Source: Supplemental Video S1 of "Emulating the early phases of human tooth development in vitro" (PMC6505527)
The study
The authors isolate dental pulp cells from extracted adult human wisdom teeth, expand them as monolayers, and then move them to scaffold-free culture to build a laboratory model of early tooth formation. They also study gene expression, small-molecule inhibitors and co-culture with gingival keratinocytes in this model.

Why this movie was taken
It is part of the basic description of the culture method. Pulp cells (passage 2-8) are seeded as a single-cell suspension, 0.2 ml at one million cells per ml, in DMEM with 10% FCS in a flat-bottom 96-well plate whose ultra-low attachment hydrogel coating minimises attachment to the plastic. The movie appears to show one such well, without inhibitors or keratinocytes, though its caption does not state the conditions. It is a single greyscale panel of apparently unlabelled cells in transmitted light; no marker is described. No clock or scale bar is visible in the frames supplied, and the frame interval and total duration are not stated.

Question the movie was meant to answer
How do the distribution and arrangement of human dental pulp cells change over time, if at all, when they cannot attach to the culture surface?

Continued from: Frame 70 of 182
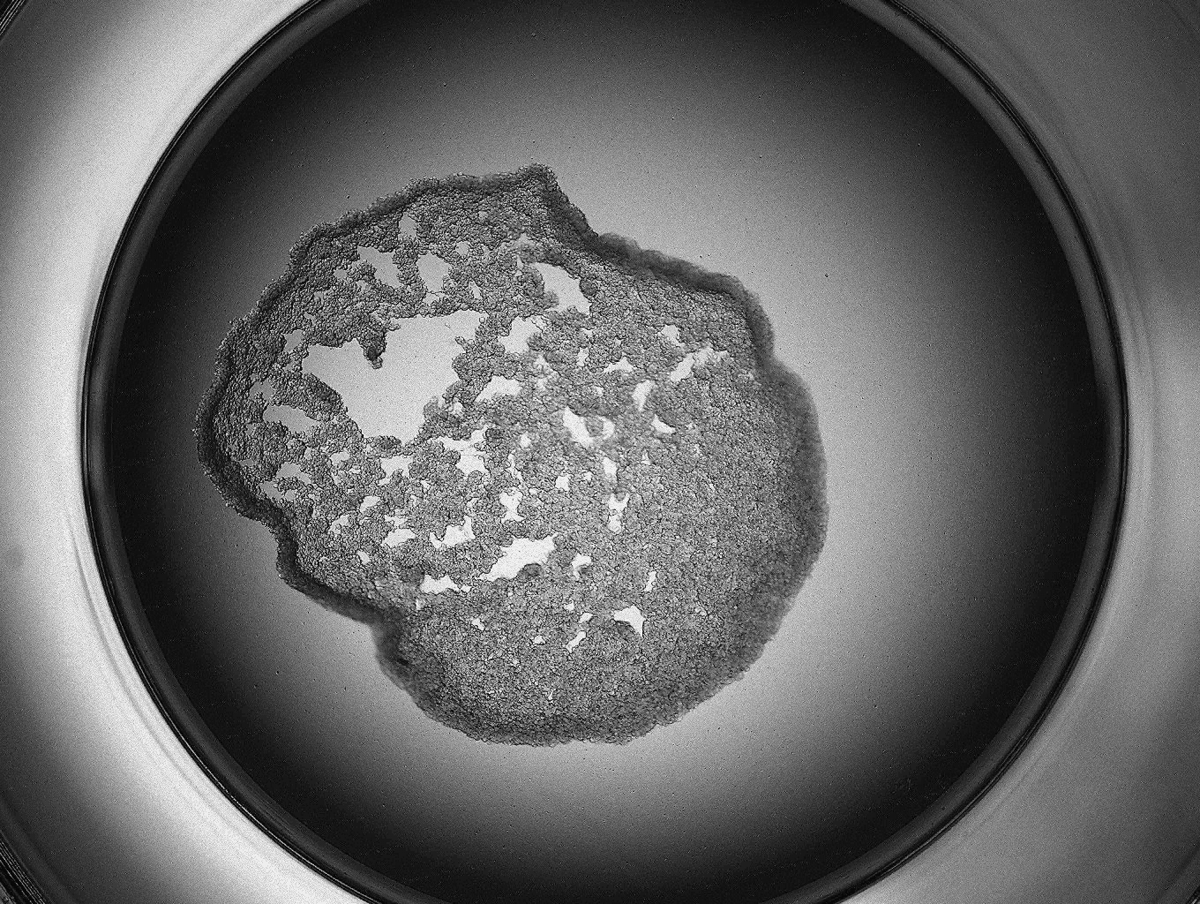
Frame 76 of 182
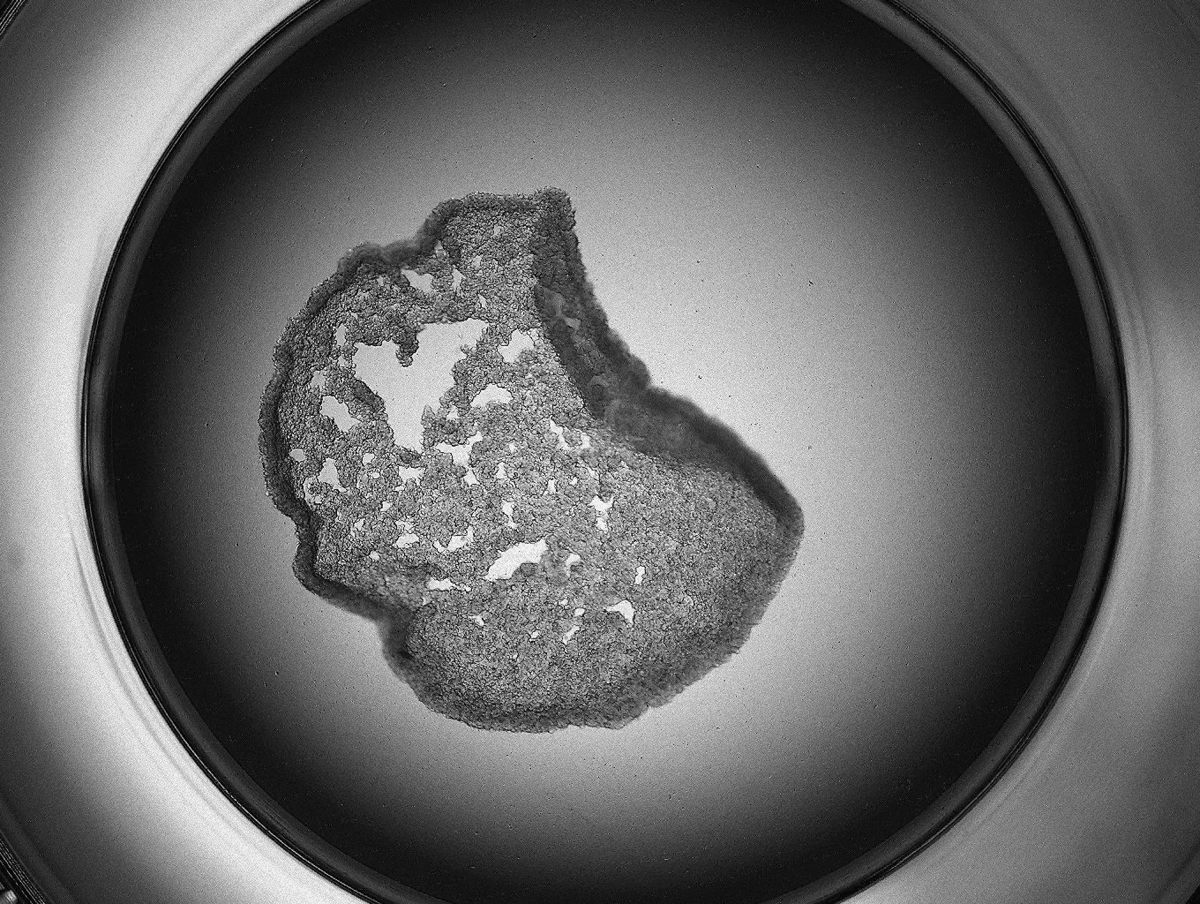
The contracting pulp-cell sheet now folds over itself. Along one side, from the first frames of this interval, the dark rim widens into a flap with a sharp inner border, and its slightly blurred edge sweeps across existing gaps, covering them instead of squeezing them shut. Paler patches inside the flap are probably holes in one of the overlapping layers. At this margin, then, the earlier choice between piling up and rolling now favours folding, although cells may also pile up.

The bend advances quickest early on, then more slowly spreads along the edge as a bulging shoulder becomes a concave arc between two pointed corners. Actomyosin tension along the rim, or stronger contraction on the upper face, could lift the thin sheet, with the corners perhaps held by residual adhesion. Folding thus adds to compaction in shrinking the footprint, and stacks cells that may adhere across layers.

As the fold starts, the late-releasing margin beside the largest opening lets go again. After holding still, it retreats in one frame step and then decelerates, pulling in by about a tenth of the sheet's width as that opening narrows. Such a start and slow-down fits a weak hold giving way and the tissue relaxing toward a new balance. The margin farthest from the fold barely moves, and several central gaps persist.

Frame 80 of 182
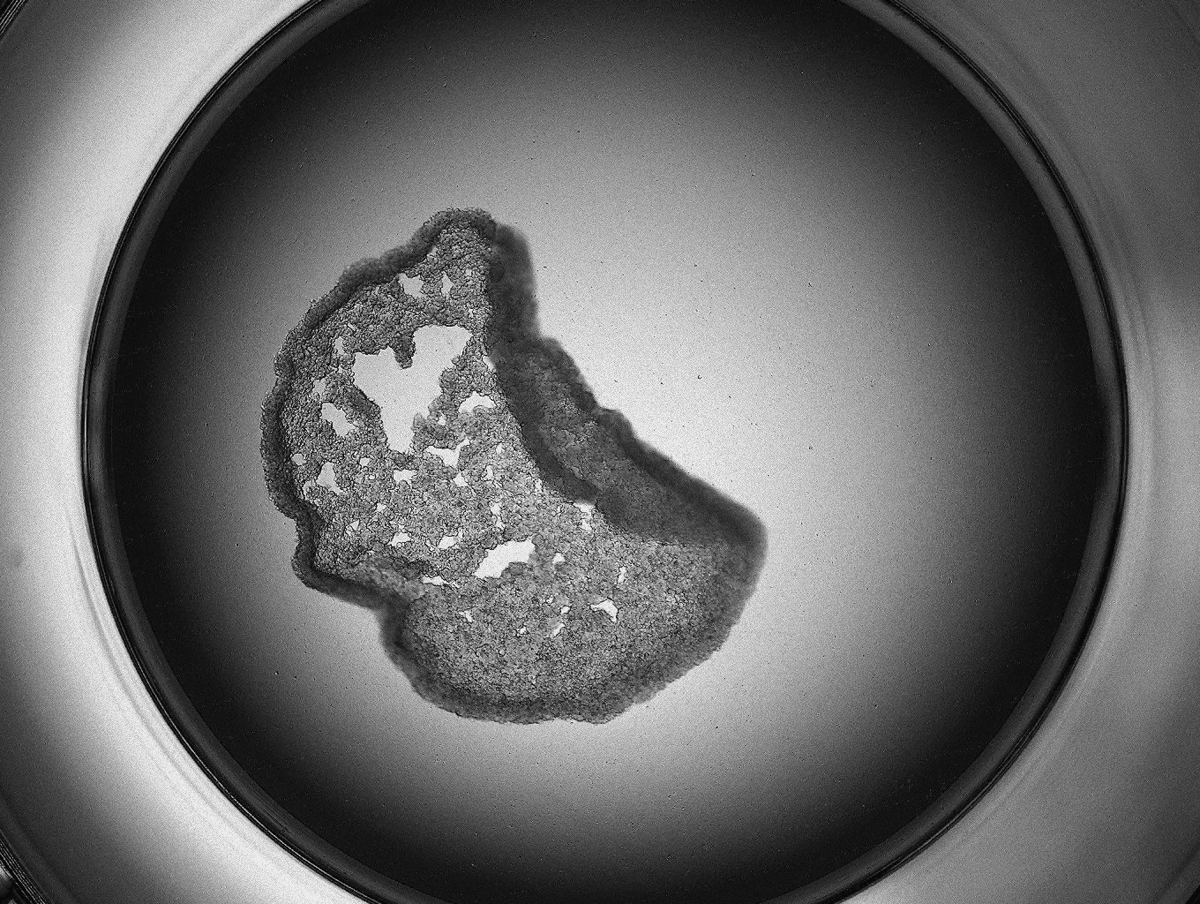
The pulp-cell sheet keeps folding, and the fold now accounts for most of its loss of area. The flap's inner border sweeps over further gaps, including one beside the largest opening, while the crease behind it retreats from the well wall. The flat region changes far less: the largest opening and many central gaps keep nearly the same size and shape, and the far margin hardly moves, so in-plane compaction is slow here.

The two corners also draw inward. The upper one blunts and blurs over the last few frames, probably as it lifts and rolls, so any residual adhesion I suggested there is weak or has released.

The pale patches within the flap fade and it darkens more evenly, as expected if holes close or become covered by cells. Cadherin and matrix contacts may be joining the stacked layers, while actomyosin tension, perhaps unequal between the sheet's two faces, drives the bend. Folding thus thickens the tissue without requiring every gap to close first.

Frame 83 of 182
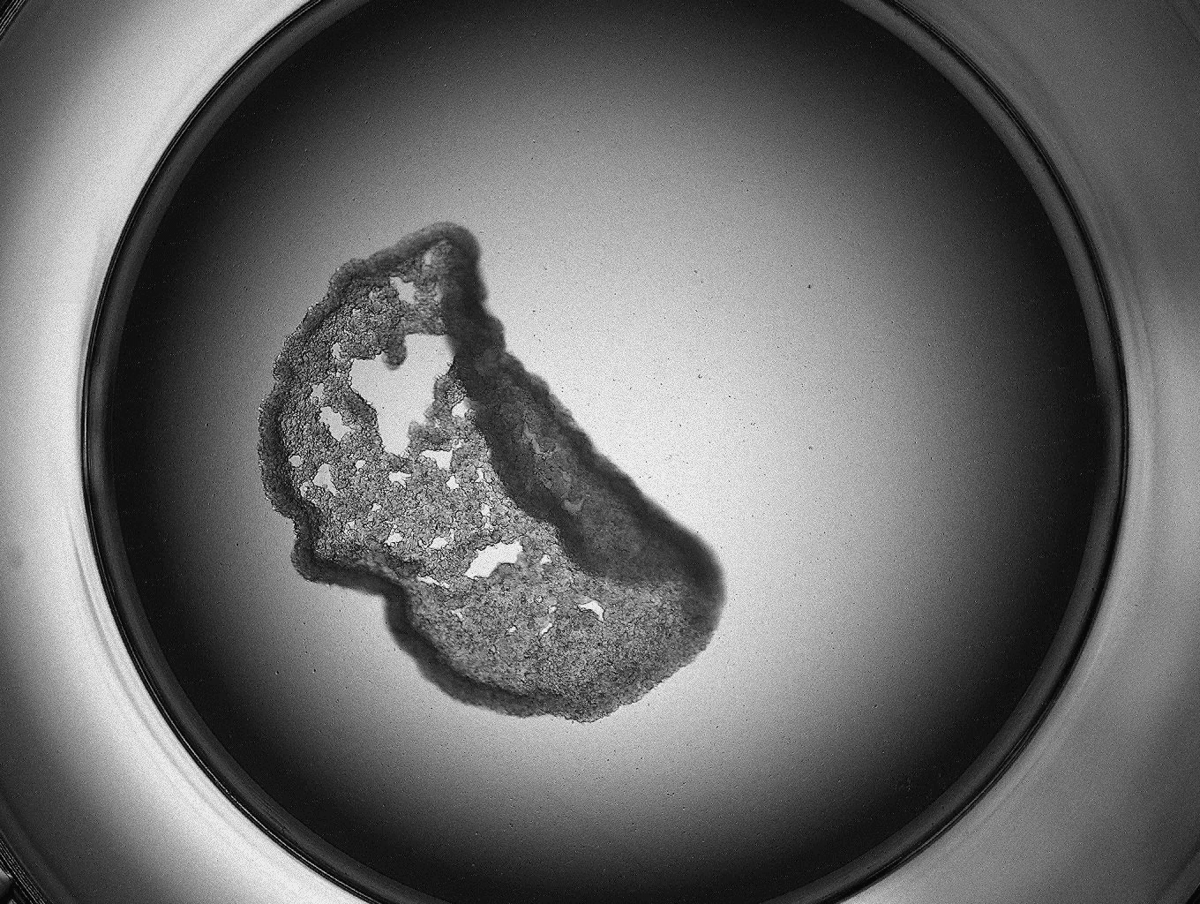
The pulp-cell sheet continues folding steadily, with little in-plane shrinkage, and a second margin begins to roll. The flap edge advances over more gaps, the crease straightens as it retreats, and the corner farther from the largest opening draws inward and rounds. Most gaps keep their shape, so bending probably still outpaces compaction, driven by actomyosin tension along the crease and rim.

The margin opposite the fold is no longer quiet everywhere. Beside the largest opening it stays put, but the lobe away from that opening draws in by roughly a tenth of its reach while its rim darkens, widens and straightens. That is how the first fold began, so this rim is probably lifting or curling too.

One gap that lay just ahead of the flap is covered and then shows through as a sharp-edged grey patch once the dark leading band passes. The cells there are bridging an open hole with a second layer, which has not yet filled it. This corrects my suggestion that fading patches meant closure: the leading band, probably the old thickened rim, can simply hide holes.

Around the other corner, the fold reaches the largest opening, and the cells along that opening's upper border blur, including the bulging clump. They are probably lifting out of focus as the bend spreads, though contact between layers does not prove they have adhered.

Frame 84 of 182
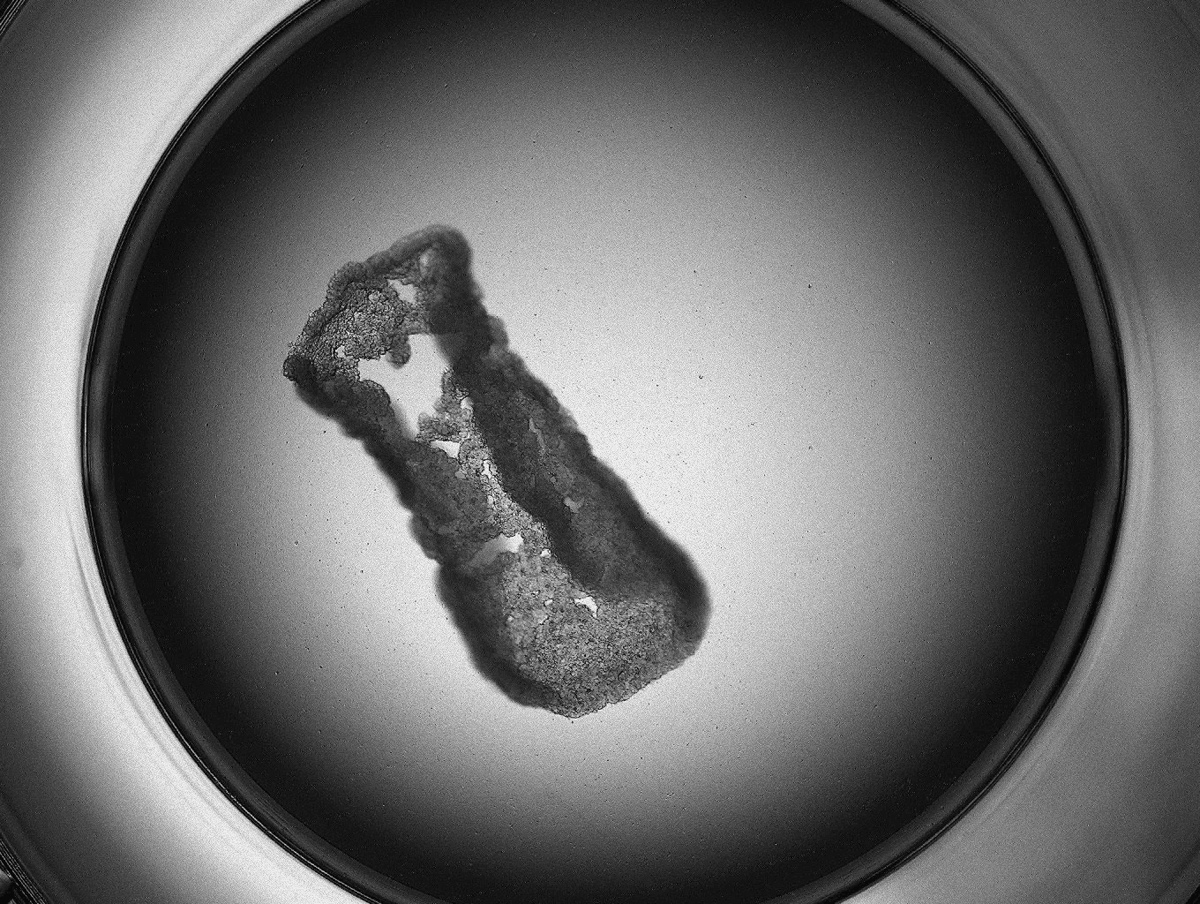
The pulp-cell sheet folds along its opposite side too, and this time abruptly. Within one frame step, the curl that had begun on the far lobe spreads along most of that margin, which swings inward as a flap, cutting the footprint by about a quarter. It hides most gaps there and turns the sheet into a narrow strip with two inward-facing flaps. Part of a large lower gap now shows grey through the new layer, as expected from overlap rather than closure.

The first fold advances no further than in the steps before, and specks on the floor stay in place, so neither a longer pause between frames nor a well-wide jolt is likely. Probably actomyosin tension had been building against weak residual adhesion until it gave way. A curling edge can also snap over once bent past a threshold, without any adhesion failing, and the rolling seen just before makes that a real alternative. Either way, the stillness of most of this margin did not mean low tension. The corner beside the largest opening remains in place, perhaps still held, while the flap tapers toward it and partly screens that opening.

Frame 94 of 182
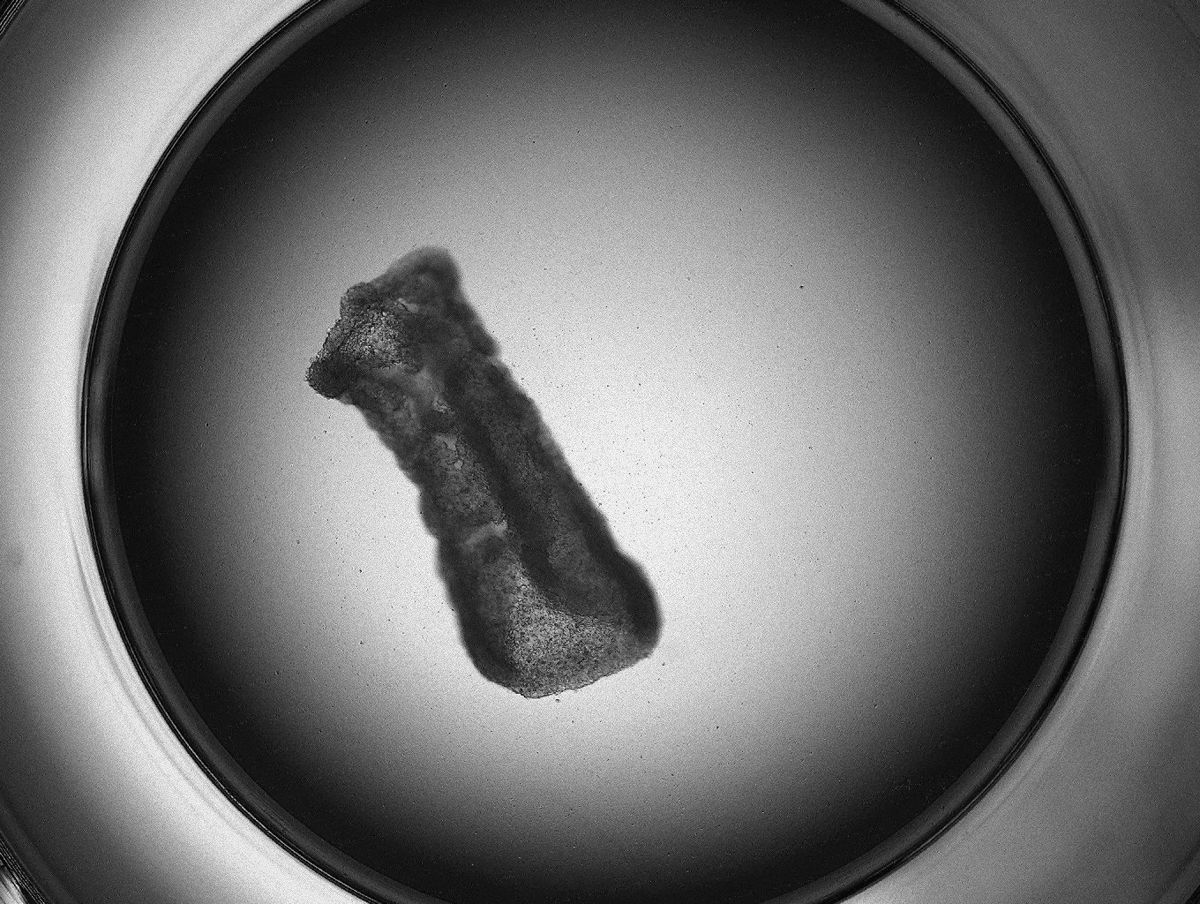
The two folds close over the middle of the pulp-cell sheet, turning most of it into a layered band. The second flap advances fastest within the first couple of frames, reaching the first flap's dark edge and covering the largest opening; progress then slows sharply. This fits release of stored stress followed by slower actomyosin-driven compaction, perhaps with the flaps now obstructing each other. Whether they have adhered cannot be told from above.

The openings are bridged more than filled: sharp-edged grey patches still show through the flap, although some shrink. Afterwards the band keeps narrowing and shortening slightly, and its side flaps darken, consistent with denser or thicker packing.

Both ends lag. The lower end keeps a paler, in-focus area that is probably still a single layer, as does a patch by the corner beside the former opening. That corner now creeps inward, so any residual adhesion there is weak or yielding gradually.

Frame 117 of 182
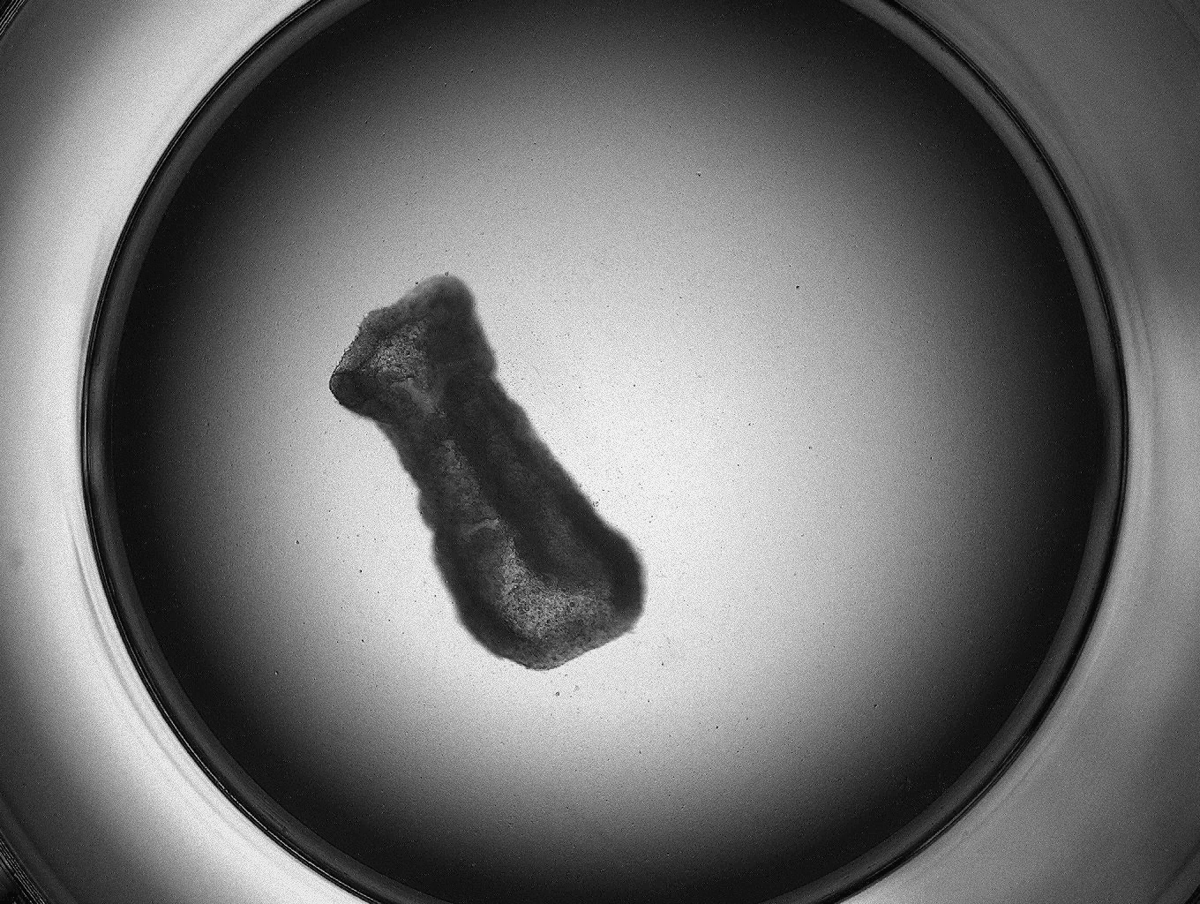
The pulp-cell band has moved from fast folding to slow, steady compaction, and it shortens much more than it narrows: it loses about 13% of its length but only about 4–5% of the width of its broad ends, while the waist tightens by about a tenth. The two ends draw toward each other at similar rates while specks on the floor stay put. The corner that lagged now moves as freely as the opposite end, so little residual adhesion probably remains there.

The flaps darken and their detail fades, and the pale, probably single-layered areas at both ends shrink. The grey bridged openings narrow too, one to a thin sliver, as expected if cells pull the hole margins together; overlap may still hide part of this. Actomyosin tension, with cadherin and matrix links tightening, probably packs the cells more densely and thickly. Lengthwise shrinkage may lead because the single-layered ends still have room to thicken, whereas the folded flanks are already stacked.

The scalloped margins smooth out, as surface tension in a cohesive tissue would do. Shortening makes the band less elongated, but it keeps a narrow waist and broad ends, which suggests that the folded layers resist cell rearrangement more like a soft solid than a fluid.

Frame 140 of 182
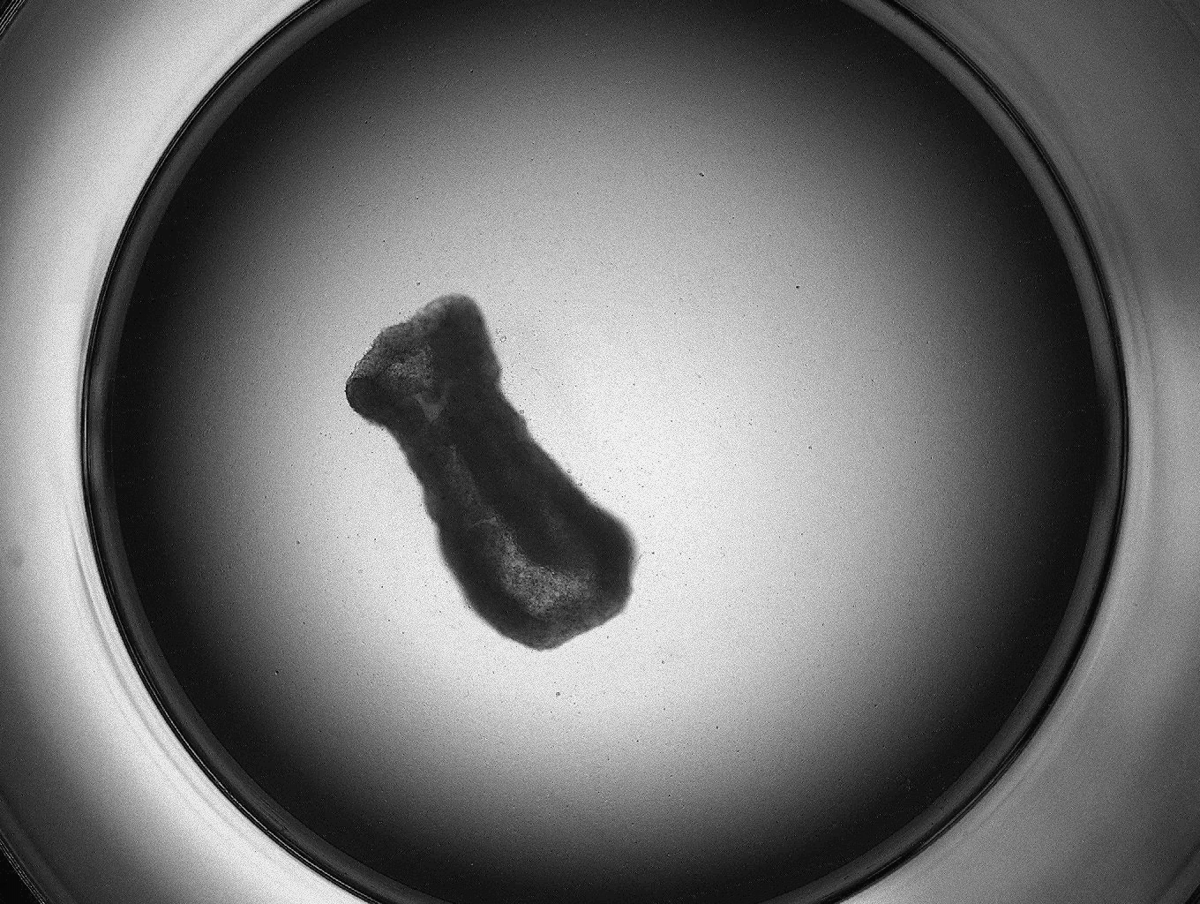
The pulp-cell band keeps compacting slowly and evenly, with no new fold or sudden release. It shortens by roughly another tenth, while its broad ends narrow slightly less. Both ends draw inward by similar amounts, as expected of a free tissue whose internal actomyosin tension is balanced.

Optical density rises as the outline shrinks: the pale strip between the flaps narrows and dims, the thin area at the lower end contracts, and the flaps darken until little internal detail shows. Cells are probably packing more tightly and thickening the tissue, with cadherin and matrix contacts perhaps joining the layers, though this view cannot show fusion.

Closure remains uneven. The sliver-like bridged opening almost vanishes, but a sharp-edged grey patch near the upper end persists, so cells there have not filled or fully covered it. The formerly lagging corner becomes a darker, rounded knob, perhaps by curling. The waist persists, supporting the idea that stacked layers and matrix resist large-scale rounding even as the edges smooth.

